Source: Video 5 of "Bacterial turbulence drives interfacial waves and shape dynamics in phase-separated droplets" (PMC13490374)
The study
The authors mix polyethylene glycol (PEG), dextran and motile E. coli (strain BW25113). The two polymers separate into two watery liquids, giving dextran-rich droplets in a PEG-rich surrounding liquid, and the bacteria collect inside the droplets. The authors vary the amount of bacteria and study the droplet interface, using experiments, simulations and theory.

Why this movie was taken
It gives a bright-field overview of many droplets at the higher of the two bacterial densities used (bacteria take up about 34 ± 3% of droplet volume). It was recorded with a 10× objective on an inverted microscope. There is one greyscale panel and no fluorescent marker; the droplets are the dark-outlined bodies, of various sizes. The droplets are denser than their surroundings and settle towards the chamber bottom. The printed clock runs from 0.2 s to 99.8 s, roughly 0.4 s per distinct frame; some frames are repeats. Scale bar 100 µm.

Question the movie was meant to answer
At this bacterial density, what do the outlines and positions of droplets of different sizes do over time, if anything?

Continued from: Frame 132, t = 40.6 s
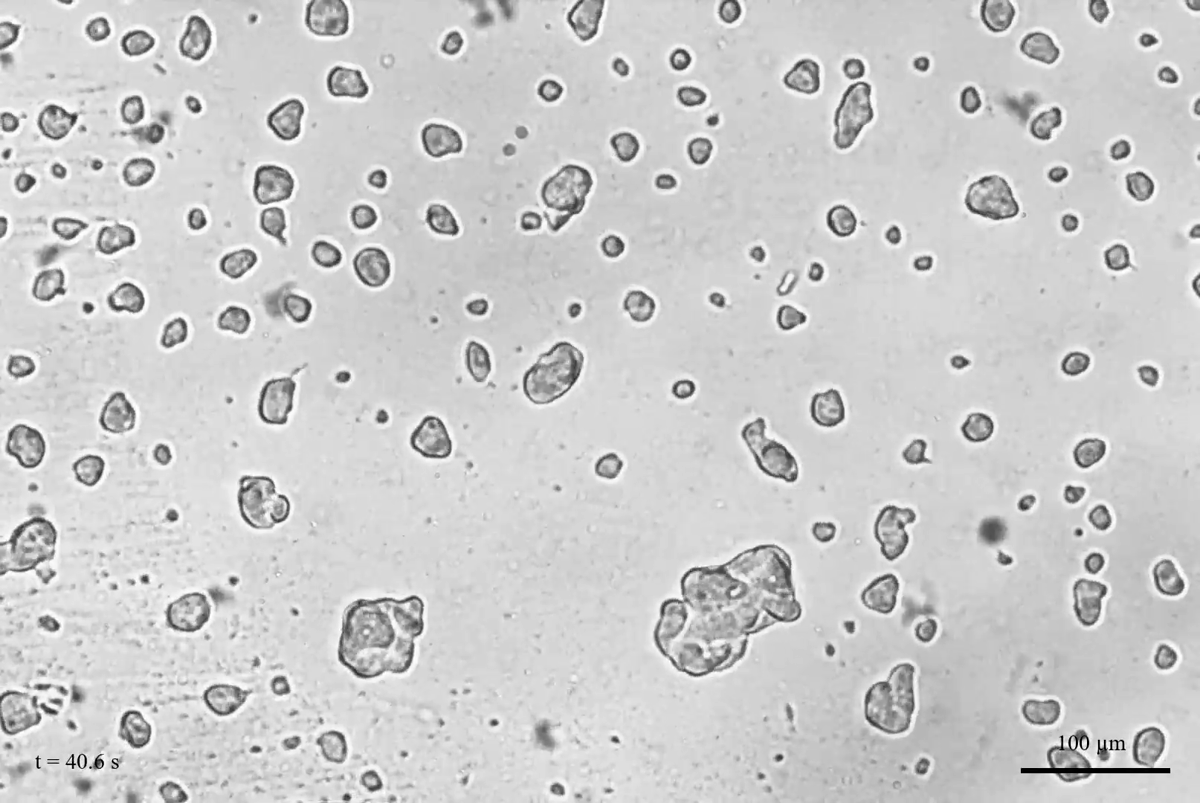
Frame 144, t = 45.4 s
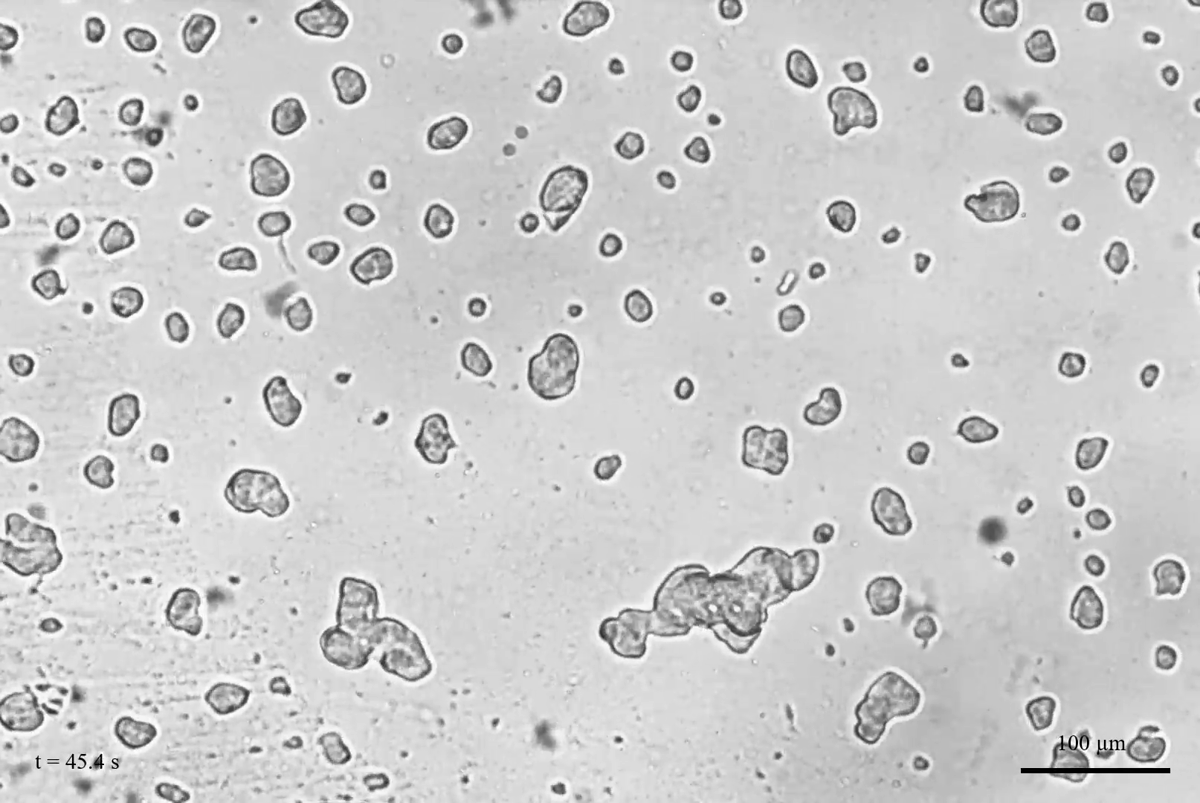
The bacteria pull the large assembly apart from both ends, stretching it from a compact mass about 110 µm across to a chain about 160 µm long while its centre barely moves. Groups of swimmers probably push in opposite directions, so they deform the body without propelling it. One end leads as a broad arm by 43 s, its base narrows by 43.8 s, and it is now a bulb on a neck; a shorter head pinches in at the other end. Both remain attached.

The former tailed wedge opens from a compact mass into three thick arms meeting at a narrow junction, with no clear separation.

Elsewhere the same activity gives opposite results: a bottle-shaped droplet rounds up by 43 s, then becomes four-lobed, while the two-lobed droplet that had once rounded up stretches to nearly 70 µm by 44.2 s. The central droplet folds and smooths again. Fine threads also have opposite fates so far. The drained end of the former dumbbell, now a filament, parts from its droplet at about 41 s and breaks into small beads. One small droplet's short tail instead lengthens to roughly 25 µm, probably interface drawn out by one or a few cells. The hooked tail persists, as pinning would predict.

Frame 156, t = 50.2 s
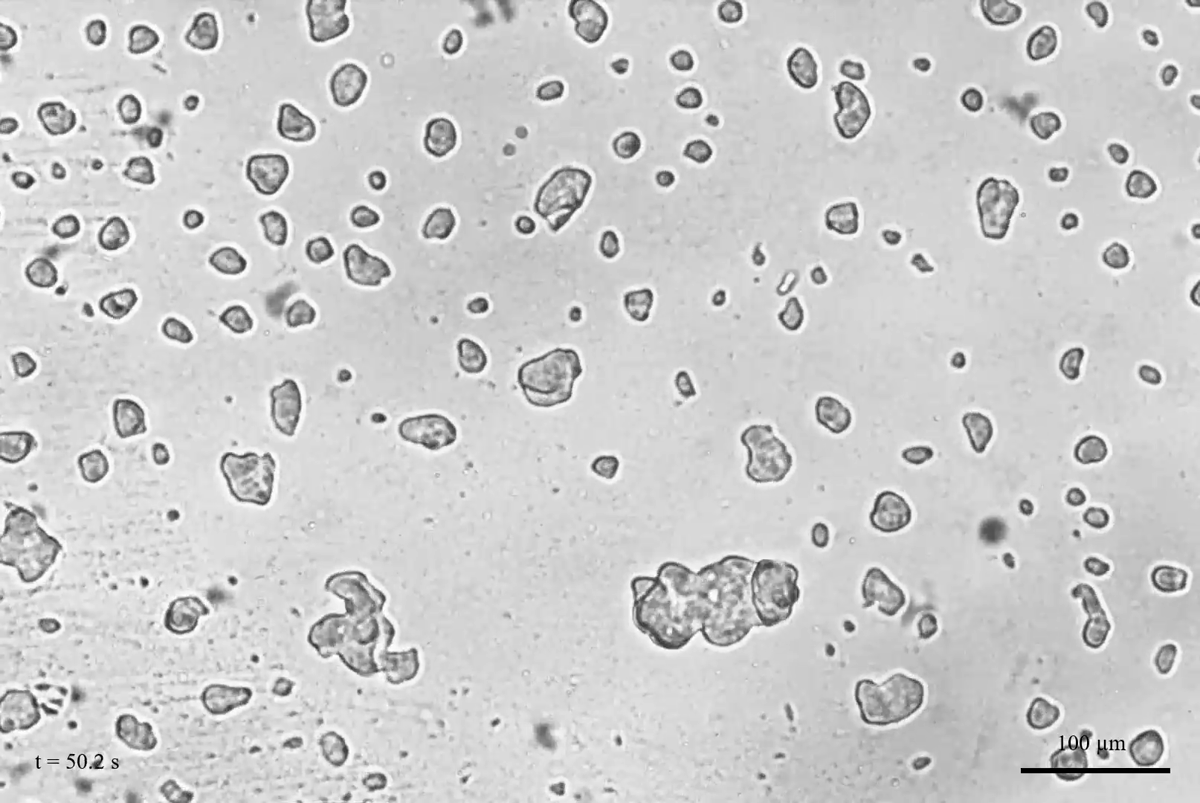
The bacteria and interfacial tension reverse the large assembly's stretch, taking back even a bulb that looked ready to leave. At 46.2 s the bulb is round and held by little more than a contact point. It then slides against the body and is mostly incorporated by about 49 s, as the chain shortens from about 160 to 110 µm. Tension probably pulls it in as outward pushing fades, though swimmers heading inward could help. At the other end, the head becomes an upright blunt arm, then folds back as a sharply outlined lobe, which may be overlap rather than a separate droplet.

The three-armed body compacts by 47 s, then regrows a hooked arm and a blunt foot on a narrow neck. A mid-sized droplet newly stretches into two lobes with a thin waist, still joined. The small droplet's roughly 25 µm filament is not drawn back: it thins and beads, stands apart from the body by about 48.5 s, and is only faint fragments by 50.2 s. Thick arms thus return while this fine thread breaks, perhaps because capillary pinching acts fastest on the thinnest liquid columns. The hooked tail persists.

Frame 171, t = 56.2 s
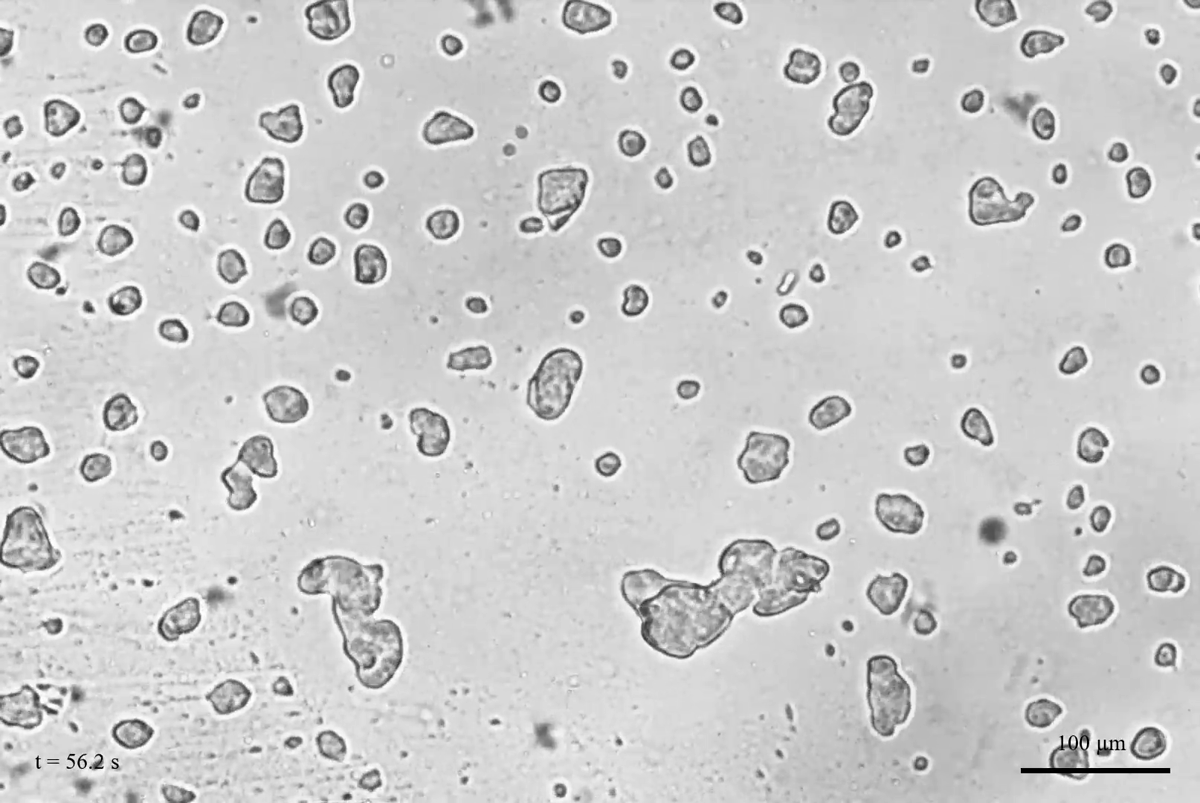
The bacteria stretch the large assembly again, along a new diagonal, from about 110 to 150 µm by 54-55 s, after which it eases back to about 140 µm. First the sharply outlined end lobe loses its boundary by 52.2 s and the whole reads as one continuous body, so that outline was probably overlap, though fusion is possible. The middle then thins, leaving two masses joined by a waist by 55.4 s. The former three-armed body follows the same order, drawing in its foot, compacting by about 54 s, then narrowing into two lobes.

A mid-sized droplet shows how an arm can return: it extends a narrow arm by 52.2 s, curls it back like a hook, and is a compact polygon by 55.4 s. Cells turning within the arm probably bend it until tension rejoins it to the body. The thin-waisted pair also becomes one compact droplet, while another droplet newly forms two beads and a bottle-shaped one grows a knobbed arm.

Even droplets under 20 µm briefly become crescents, but scarcely travel. The hooked tail persists.

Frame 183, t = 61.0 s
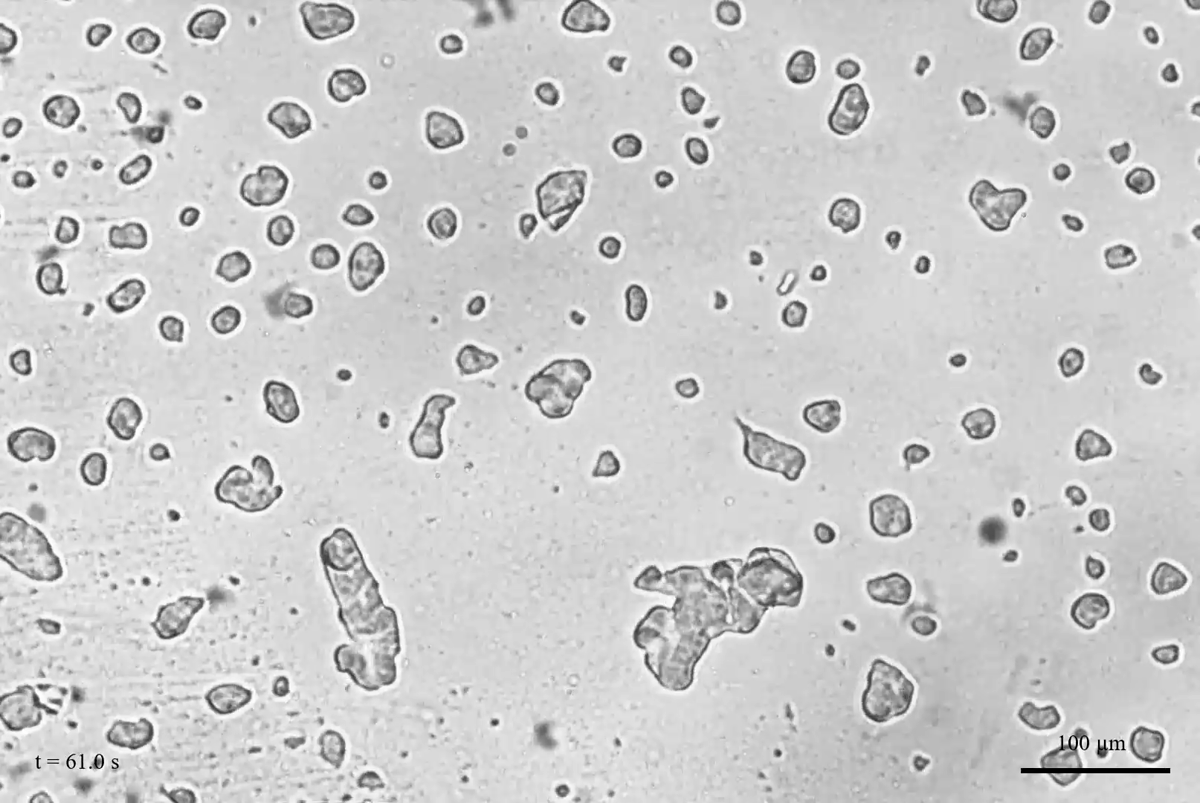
The bacteria and interfacial tension now take the large assembly's projections through a cycle of thinning, curling and re-contact. Its end lobe narrows to a slim arm by 57.8 s, bends into a hook within about a second, and shortens to a small bulb by 60.2 s before broadening against the body. Cells turning inside the arm probably bend it while tension drains it back. A second knob rises near the waist, where crossing outlines then crowd; this could be folding or new contact, and the frames do not show a released droplet.

The former three-armed body's waist tightens until about 57.8 s, then refills, leaving a column about 110 µm long. The two-bead droplet folds into a compact body, then opens into curved arms, and the knobbed arm is withdrawn by 58.6 s. A roughly hexagonal droplet instead becomes lobed and then draws out a fine tail of 15-20 µm, perhaps the remnant of a drained arm. The smallest droplets barely travel, and the hooked tail persists.

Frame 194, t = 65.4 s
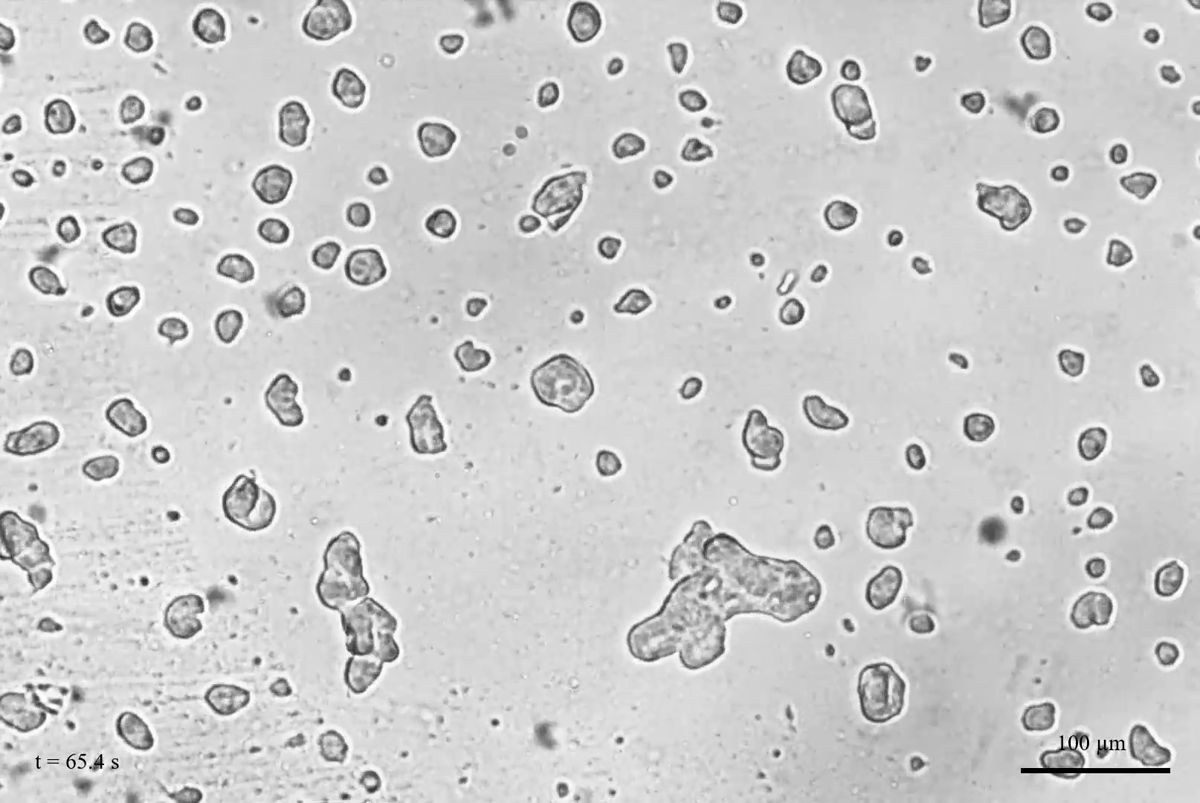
The bacteria and interfacial tension now clear much of the large assembly's tangle and redirect it into thick arms. By about 63.4 s most of the crossing outlines near its waist are gone, fitting folding or renewed contact rather than release. One mass then stretches into a broad arm, while the opposite mass splits its end into two blunt lobes. Cells pushing outward together in each arm probably drive this. A smaller lobe stays outlined beside the junction, so full merging is uncertain. Small bright spots stand out inside, as they have on and off since the first seconds; they are perhaps pockets of PEG-rich liquid trapped as folds close.

The column does the opposite: it keeps its length of about 110 µm but pinches into a knobbly chain, still touching. The central droplet unfolds within a second or two, then stays nearly smooth to 65.4 s. The fine-tailed droplet sheds the end of its tail: the thread thins away at about 63 s and leaves a small bead standing apart, while its base is taken up. The droplet then becomes a dumbbell and folds over a small foot. The hooked tail persists, still consistent with pinning.

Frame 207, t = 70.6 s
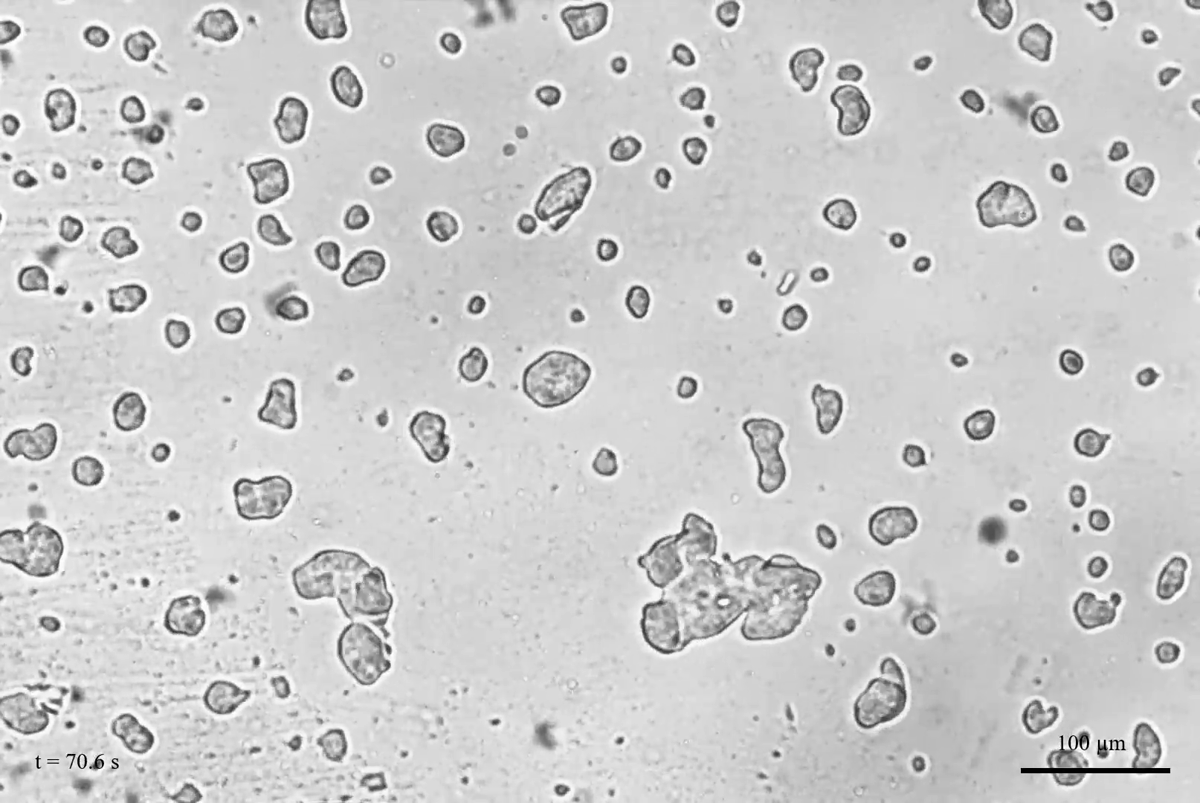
The bacteria and interfacial tension fold the large assembly's broad arm back and partly fuse its tangle. The arm's end bends by 67 s, and by 68.2 s the arm is a sharply outlined wedge on a narrow junction, then broadens into a lobed mass. Meanwhile the small lobe left outlined beside the junction loses its boundary, so merging or unfolding now looks likely there. A bright spot persists inside the main mass throughout, which strengthens the idea of a trapped PEG-rich pocket. By 70.6 s, new necks and outlines reappear at the opposite end, without visible release.

The knobbly chain regains continuity by about 67 s, then pinches into a bent upper body and a rounded lower one, nearly separated except for apparent contact and a fine strand.

The central droplet folds over itself until about 69 s, then opens into a smooth ellipse. A mid-sized droplet buds a knob of about 5 µm, which is drawn back within two seconds. The hooked tail persists.

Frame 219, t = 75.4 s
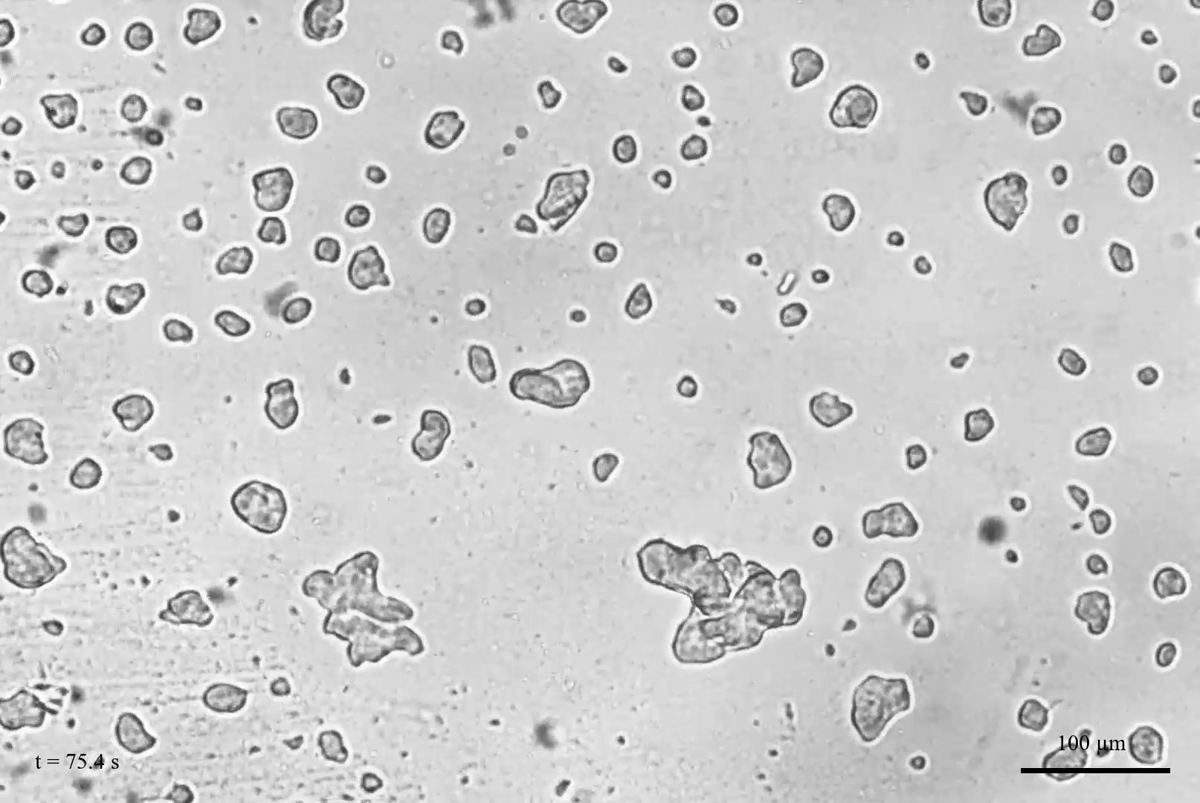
The bacteria and interfacial tension rejoin the bent upper body and its rounded partner, then nearly cleave the result along a new plane. By 72.2 s the two read as one column with a hooked arm. By 73.8 s a bright seam crosses it, and at 75.4 s two many-armed masses face each other across a narrow cleft that closes to contact, or a thin bridge, at one edge. Groups of cells probably push several arms out at once, drawing liquid from the middle. PEG-rich liquid probably fills the seam, and the contact means that complete separation is not established.

In the large assembly, an upper lobe thins to a curved arm by 72 s, folds back over the body, then emerges by 75.4 s as a thick arm with a deep cleft beneath it. The bright spot is no longer recognisable, so the suspected PEG pocket may have opened into that cleft or been hidden by folding.

The central droplet stays compact until 74.6 s, then becomes two overlapping lobes within 0.8 s, an abruptness that suggests concerted pushing. The hooked tail persists.

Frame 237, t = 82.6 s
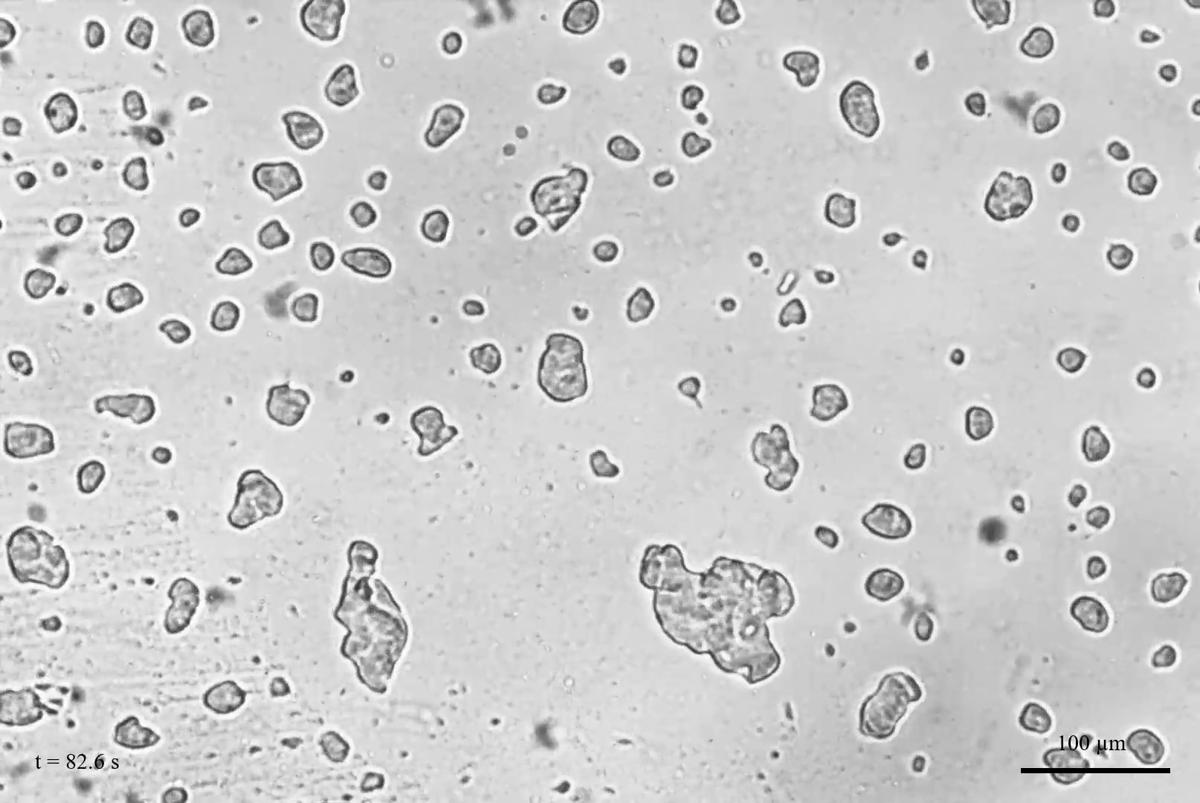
The bacteria and interfacial tension rejoin the two facing masses within about 1.2 s: by 76.6 s the seam is gone and they form one C-shaped body. So fast a recovery fits a deep fold or a surviving bridge at least as well as brief separation. The body then straightens into a spindle about 100 µm long, with a small head on a narrow neck.

The large assembly closes its cleft as the thick arm bends back. By 79 s it is a broad polygon with fewer internal outlines, so its lobes have probably opened out or fused. Its corners then stretch into arms, which partly shorten by 82.6 s. Bright spots show inside by about 77 s, just after the cleft closes, and are seen again later, supporting PEG-rich pockets trapped by folding.

The central droplet compacts, folds again, then becomes bottle-shaped without an internal outline. A droplet barely 12 µm across draws out a fine tail by 81.4 s, probably pushed by one or a few cells. The hooked tail persists.

